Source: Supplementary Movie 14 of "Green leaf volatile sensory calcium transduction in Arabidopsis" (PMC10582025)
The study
The authors expose living Arabidopsis plants to volatile compounds of the kind released by injured plants, image cytosolic calcium in the leaves, and compare different leaf tissues using lines that express a calcium sensor under tissue-specific promoters.

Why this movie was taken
It is the cellular-level recording for the epidermal line (pATML1::GCaMP3). The ATML1 promoter is used to express the calcium sensor GCaMP3 (green, brighter when cytosolic calcium rises) selectively in epidermal cells. Leaf 1, the oldest leaf, of a plant about two weeks old is exposed to the volatile (Z)-3-hexenal (Z-3-HAL) and viewed with an upright confocal laser scanning microscope (488 nm excitation, 510–560 nm detection). Single green panel. The printed clock runs from 000 to 715 sec; the frame interval, the dose in this recording and the exact moment of application on this clock are not stated. No scale bar is visible in the frames seen; the matching paper figure uses a 50 µm bar.

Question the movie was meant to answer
Does cytosolic calcium change in epidermal cells during exposure to Z-3-HAL, and if so, when and where?

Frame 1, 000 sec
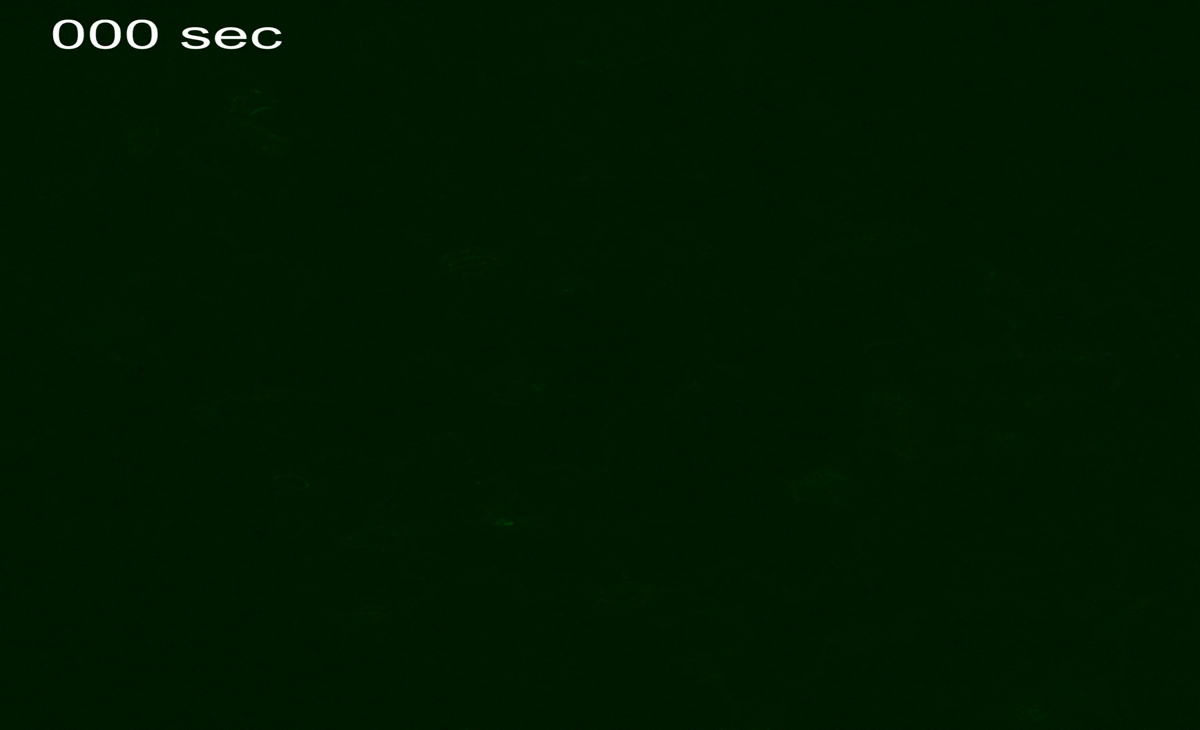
The leaf epidermis is a single layer of interlocking pavement cells, broken by stomata whose paired guard cells gate gas exchange with the air spaces around the mesophyll. In these cells, as in other plant cells, Ca²⁺ pumps and exchangers hold cytosolic calcium near 100–200 nM [PMC11894410], far below the level in the wall and vacuole, so opening channels can raise it within seconds. GCaMP3, expressed here from the epidermal ATML1 promoter, brightens when calcium binds its calmodulin domain. Because the large vacuole presses the cytosol into a thin layer, the reporter samples mainly cell margins and strands.

The experiment asks whether Z-3-HAL, a reactive aldehyde that wounded leaves make from membrane-derived fatty acids, triggers such a rise. Volatiles can enter leaves through stomata and the cuticle [PMC9528081], so the delay and pattern of any response may hint at the route.

At 0 sec the epidermis appears to be at rest: GCaMP3 is barely above background. It faintly traces stretches of lobed pavement cell margin and several small lens shapes with paired lines around a slit, very probably guard cells, so the optical section does lie in the epidermis. One small brighter spot remains of uncertain identity. No cell or group shows a clear calcium elevation. Dimness alone cannot separate low calcium from weak expression; a later rise in these same cells would.

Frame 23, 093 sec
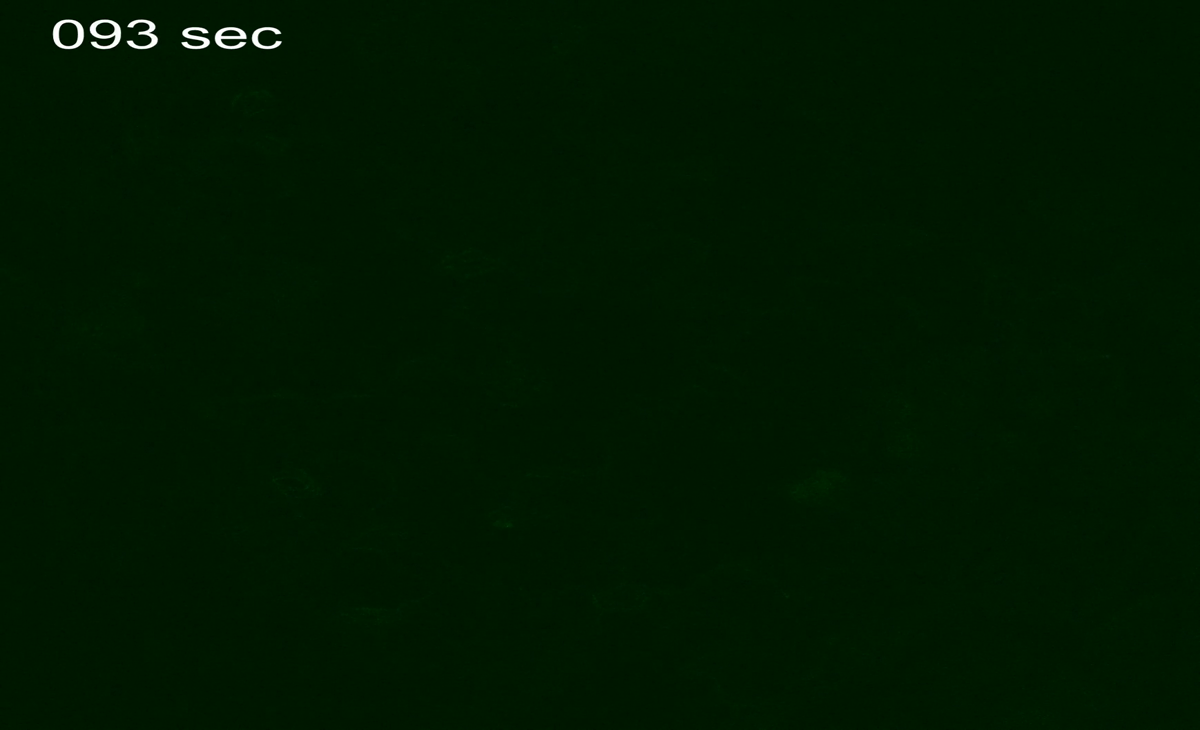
The epidermal cells still hold cytosolic calcium near its resting level: over these 93 sec no cell, neighbouring group or front of cells shows a lasting GCaMP3 rise. Pumps and exchangers are probably still balancing the small leak of calcium into the cytosol. One small, diffuse patch, already visible at 0 sec, brightens slightly from about 38 to 60 sec and is back at its starting level by 93 sec, without spreading. Two other diffuse patches brighten slightly over the same seconds, so a small movement of the leaf through the optical section explains the change better than a calcium transient in one cell. The brighter spot noted earlier loses about a third of its signal in the first 40 sec and then stays roughly steady, so it gives no sign of a developing signal.

Because the moment of application is not given, this quiet period could precede exposure, or reflect the time Z-3-HAL needs to reach the cells and open calcium channels. It therefore serves as a baseline, not as evidence that the epidermis is insensitive.

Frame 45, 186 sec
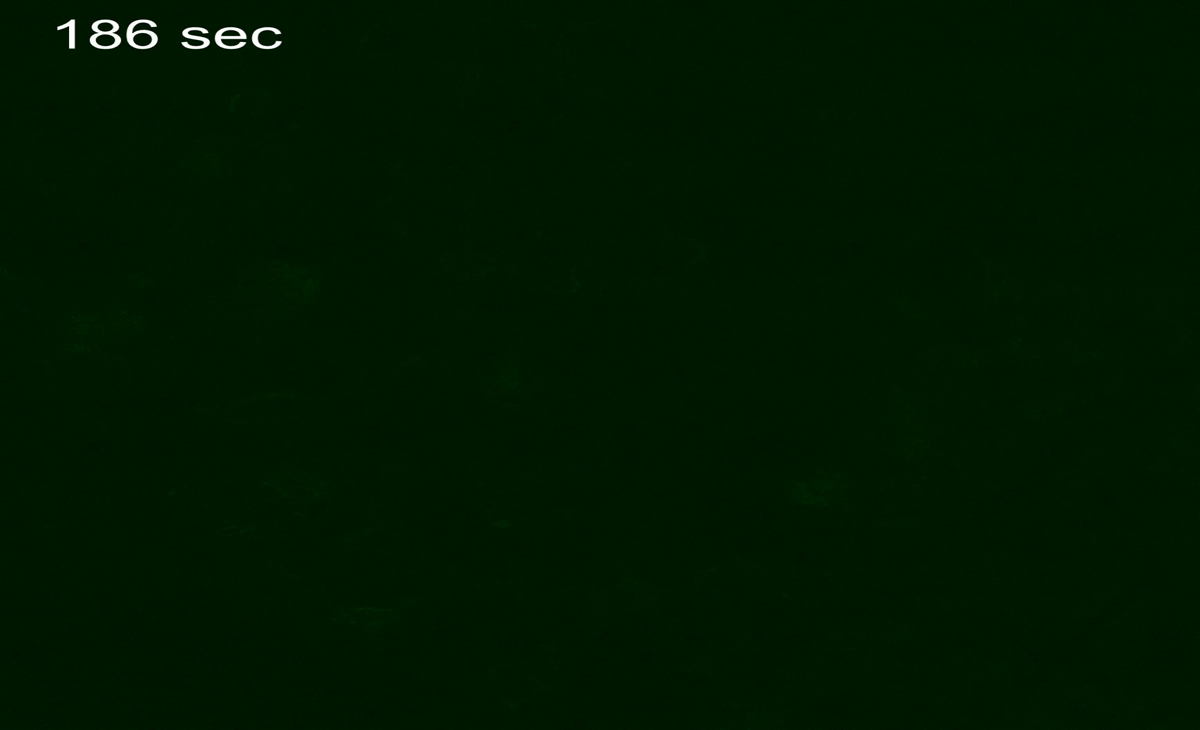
The epidermis as a whole still holds cytosolic calcium near rest at 186 sec, with no coordinated GCaMP3 rise and no front passing between cells. The one new feature is local: a diffuse patch, nearly invisible at 93 sec, brightens within about 10 sec around 150–160 sec and is weaker by 186 sec, with a fainter patch beside it.

A brief opening of calcium channels in one cell, followed by pumping back out, could produce such a non-spreading rise. A small shift of the leaf through the thin optical section is the better explanation, because the whole view changes in the same few seconds: the patch noted earlier and the small bright spot dim, some stomata blur, and another pair of guard cell lines sharpens. The earlier patch then partly returns as the new one fades. The diffuse, broad look of the new patch fits cytosol spread under the wall of a cell grazed by the section, rather than guard cells.

If Z-3-HAL is already present, it has not yet triggered a tissue-wide response here; without the application time, no delay can be calculated.

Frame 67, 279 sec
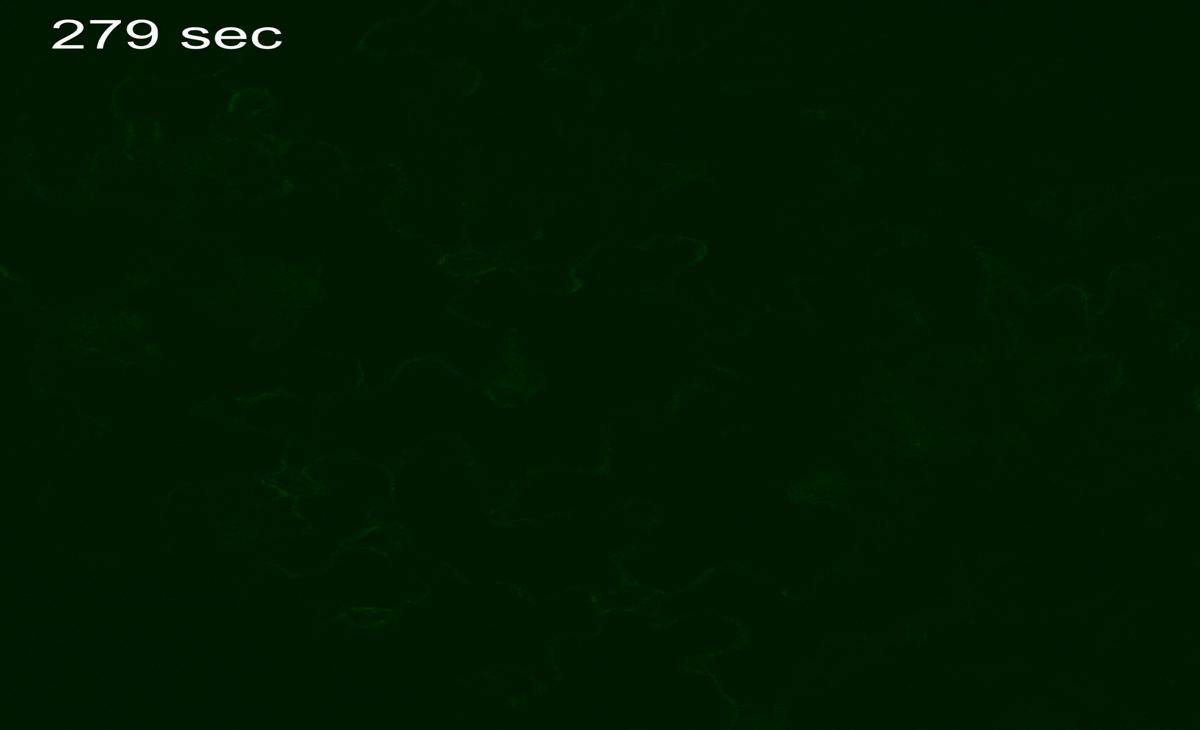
Epidermal cells are now beginning a shared, gradual rise in cytosolic calcium. A few curved margins are faintly brighter by about 215 sec, the gain is clear by 232 sec, and by 279 sec GCaMP3 along margins that stay in the section is about two and a half times its resting brightness above background. Wavy outlines of interlocking pavement cells are now visible in many parts of the field, together with lens-shaped outlines around a dark slit, very probably stomata with their guard cells.

The signal follows cell edges because the vacuole confines the cytosol there. Most parts of the field start to climb within a few tens of seconds of each other and without a clear front, which fits many cells each admitting calcium as Z-3-HAL or a signal from the tissue below reaches them. Influx probably now exceeds removal by pumps; the channels and calcium source are not shown. The stomata begin with the pavement cells around them, with no obvious lead.

A focus drift could also sharpen margins, but the progressive gain across the field, with several diffuse patches persisting in place, makes this less likely as the whole explanation. The rise is still weak, so its continuation will be the test.

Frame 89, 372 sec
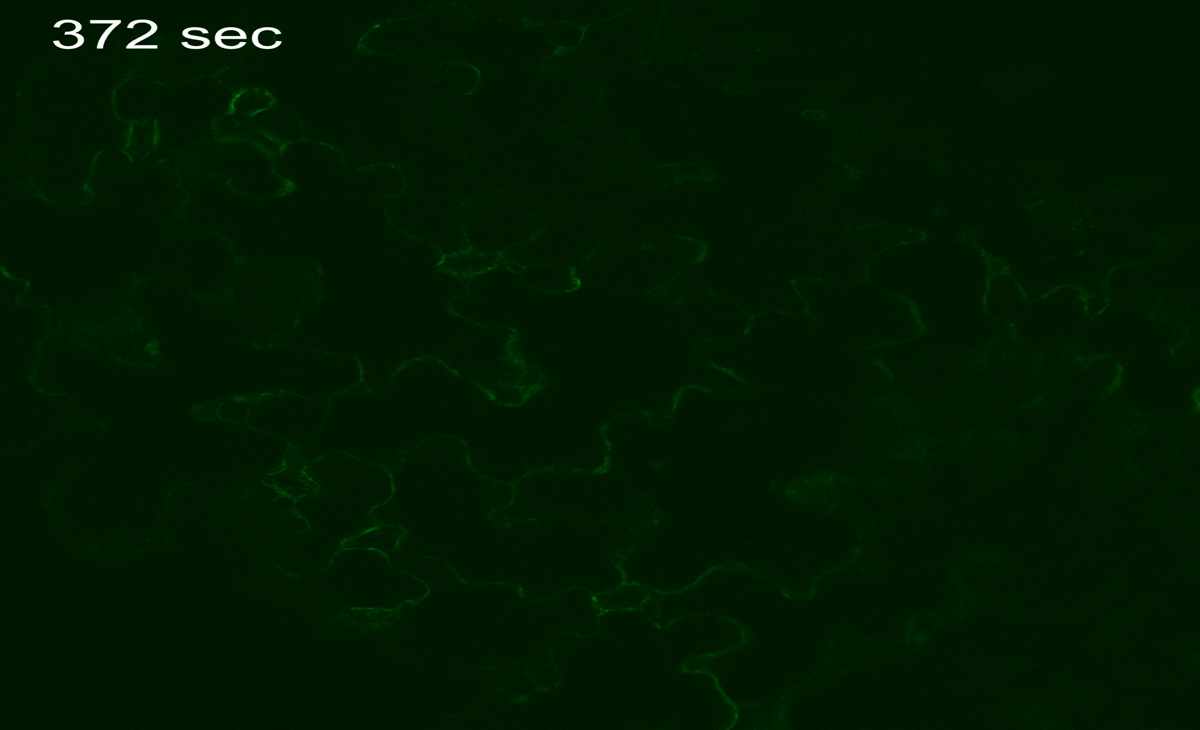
The epidermal cells are now in a sustained, shared rise in cytosolic calcium, which supports the earlier reading. GCaMP3 strengthens steadily, nearly tripling above background between 279 and 372 sec along margins that were already faint, and the fragments join into long, lobed outlines of pavement cells. Because the same margins brighten in place across much of the field, a focus change is unlikely to be the main cause, and making new sensor would probably take longer than 90 sec.

The cells climb together, without a sharp spike, travelling front or clear decline. Influx, or release from internal stores, therefore probably keeps exceeding removal by pumps, perhaps as Z-3-HAL accumulates. Its gradual arrival through the cuticle, or through stomata and the inner air spaces, could produce this slow slope; mesophyll signals are also possible but not reported by this line.

Several lens-shaped or angular outlines are among the brightest. Many enclose a dark slit and have neighbouring cell margins joining them, so they are very probably stomatal complexes. They climb in step with the pavement cells, and their thicker cytosol could explain the stronger signal without higher calcium.

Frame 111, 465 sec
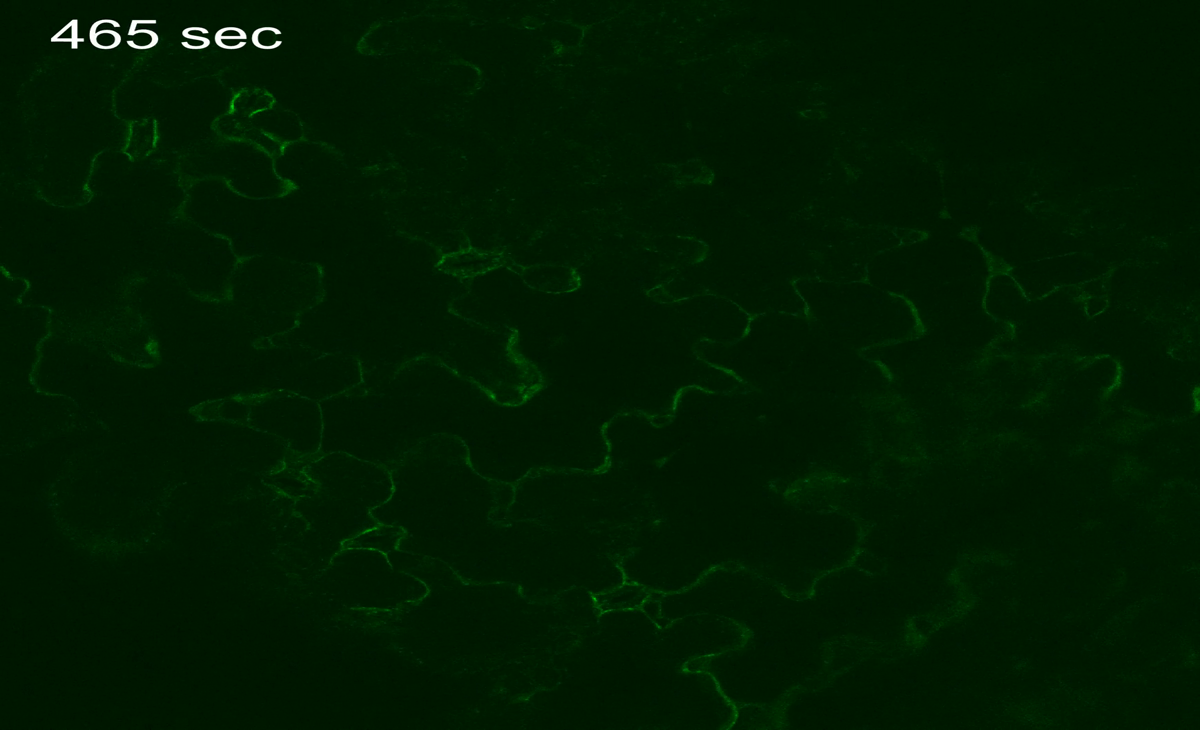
The epidermal cells keep raising their cytosolic calcium at about the same pace as before. Between 372 and 465 sec GCaMP3 along margins that stay in the section gains roughly another three quarters, and outlines that were barely traceable become continuous. No cell shows a sharp spike or repeated oscillation, and no front crosses the tissue. Entry plus any release from stores probably still exceeds pumping, as expected if Z-3-HAL exposure persists, rather than one brief pulse that is quickly cleared.

Some neighbouring margins fade while others sharpen, including parts of the same cell outline. Calcium should even out within a cell over this time, so the leaf is also drifting slowly through the optical section. Newly visible margins are therefore not proof of newly responding cells; the steady gain along margins that keep their shape is the sounder evidence. Most stomatal complexes brighten along with the pavement cells, without a distinct time course of their own.

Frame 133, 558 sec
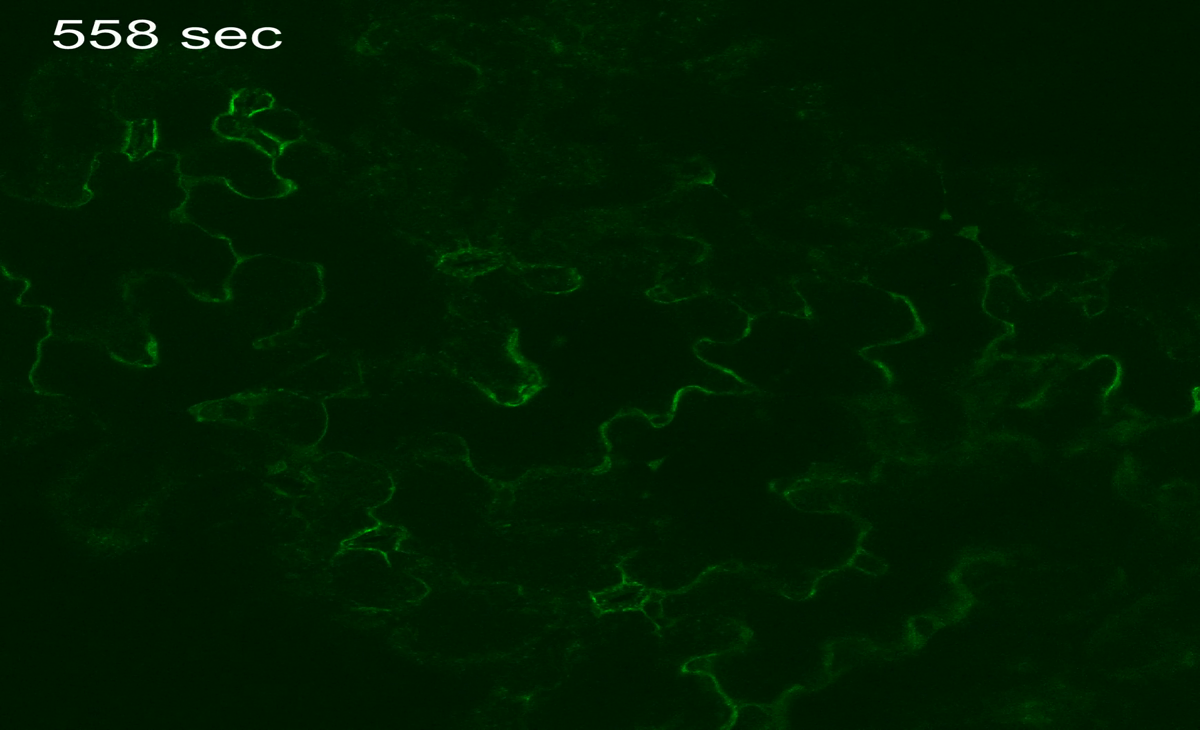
The epidermal cells are still raising their cytosolic calcium, now more than five minutes after the rise began. GCaMP3 along lobed pavement cell margins that stay in the section gains roughly another third between 465 and 558 sec, at nearly the same pace as before, with no spike, oscillation or sign of recovery. Entry therefore probably still exceeds removal, as expected if Z-3-HAL keeps arriving or its effect on channels or pumps persists. The continuing gain also shows that the sensor is not yet generally saturated.

Other local changes mostly reflect which part of each cell is sampled. From about 512 sec, several central margins thin and break up, some giving way to faint speckle, while margins to one side sharpen and a few outlines appear elsewhere. Speckle is expected where the section grazes the thin cytosol under the outer or inner wall, so the leaf is probably tilting or shifting. The fading margins, and the brief dip they cause around 525–545 sec, are therefore weak evidence for calcium recovery.

Most stomatal complexes keep brightening with their neighbours; two in the central area stall or fade as that area leaves the section.

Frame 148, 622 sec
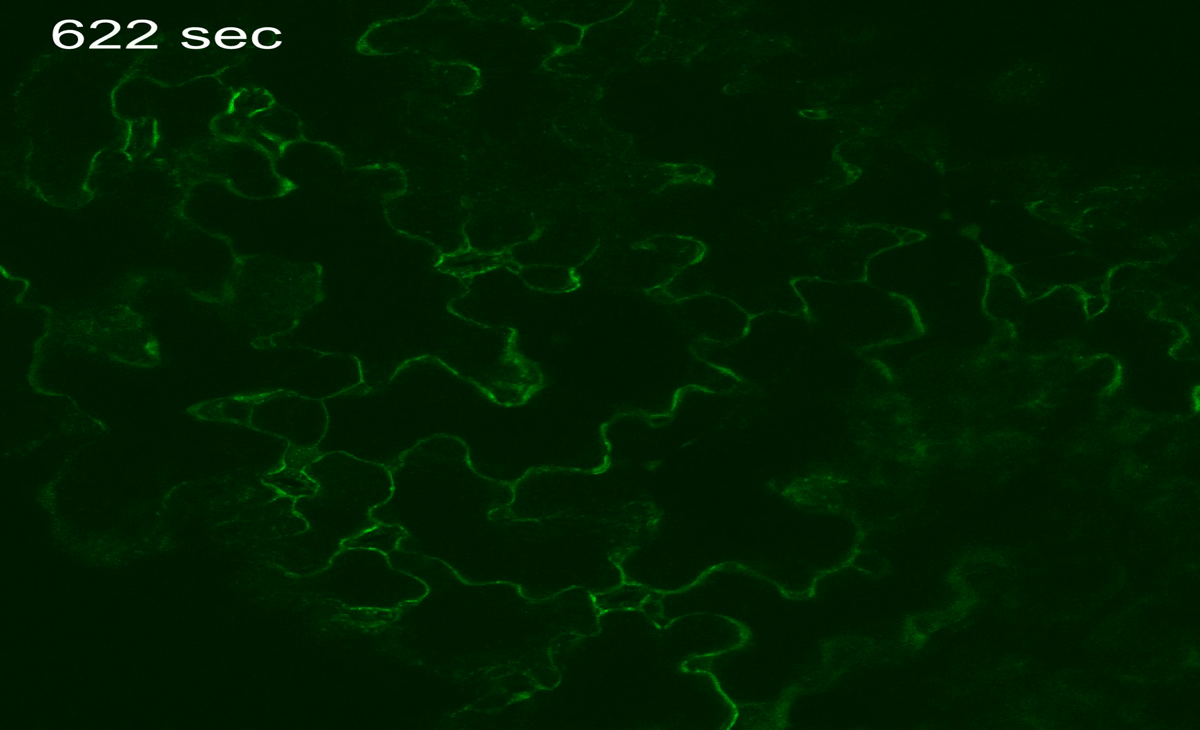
The epidermal cells continue to accumulate cytosolic calcium: from 558 to 600 sec, while the view is stable, GCaMP3 along in-section margins gains about another tenth. The abrupt gain in outlines afterwards is best explained by a shift of the tissue relative to the optical section. By 609 sec, and strongly by 622 sec, speckled central cells give way to continuous lobed margins, while cells to one side lose sharp edges and show diffuse or speckled cytosol. A new calcium wave would not turn one cell's margin into a view of its face, and margins that stay in the section throughout show no jump.

The shift shows that pavement cells whose margins had faded are brighter than before they were lost from view, so those cells had probably kept their high calcium and gone on climbing. Entry therefore probably still exceeds removal more than six minutes after the rise began.

The stomatal complexes stand out more clearly, with neighbouring cell margins converging on them. The two central ones that brighten abruptly do so with the shift, while the others change little, so this does not show a separate guard cell response.

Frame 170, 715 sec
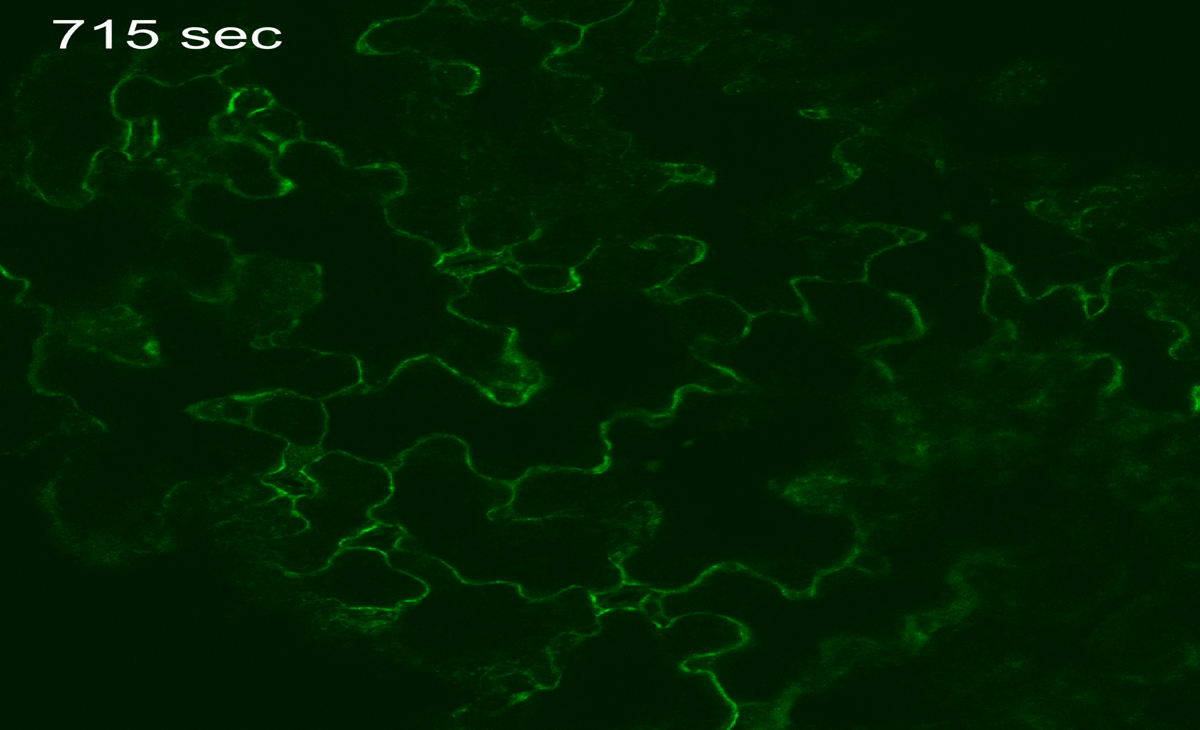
The epidermal cells are still raising their cytosolic calcium when the recording ends, about 500 sec after the rise first became visible. This is the cleanest test of the later response, because the optical section stays steady: from 626 to 715 sec the same lobed pavement cell margins keep their shape while GCaMP3 gains about a fifth, a small but continuous climb well beyond the flicker between frames and present in almost every part of the field. No cell spikes, oscillates or clearly recovers, and most stomatal complexes brighten with their neighbours. Calcium entry probably still exceeds removal, perhaps because Z-3-HAL or its effects persist, and the sensor is not generally saturated.

Over the whole movie, the epidermis answers with a gradual, shared rise from about 215 sec that climbs at a nearly steady pace to the end, without a travelling front, plateau or recovery. Focus shifts make its exact size and cell-to-cell timing uncertain. The delay after exposure, the calcium source and the dependence on Z-3-HAL need the application time and controls not shown here.

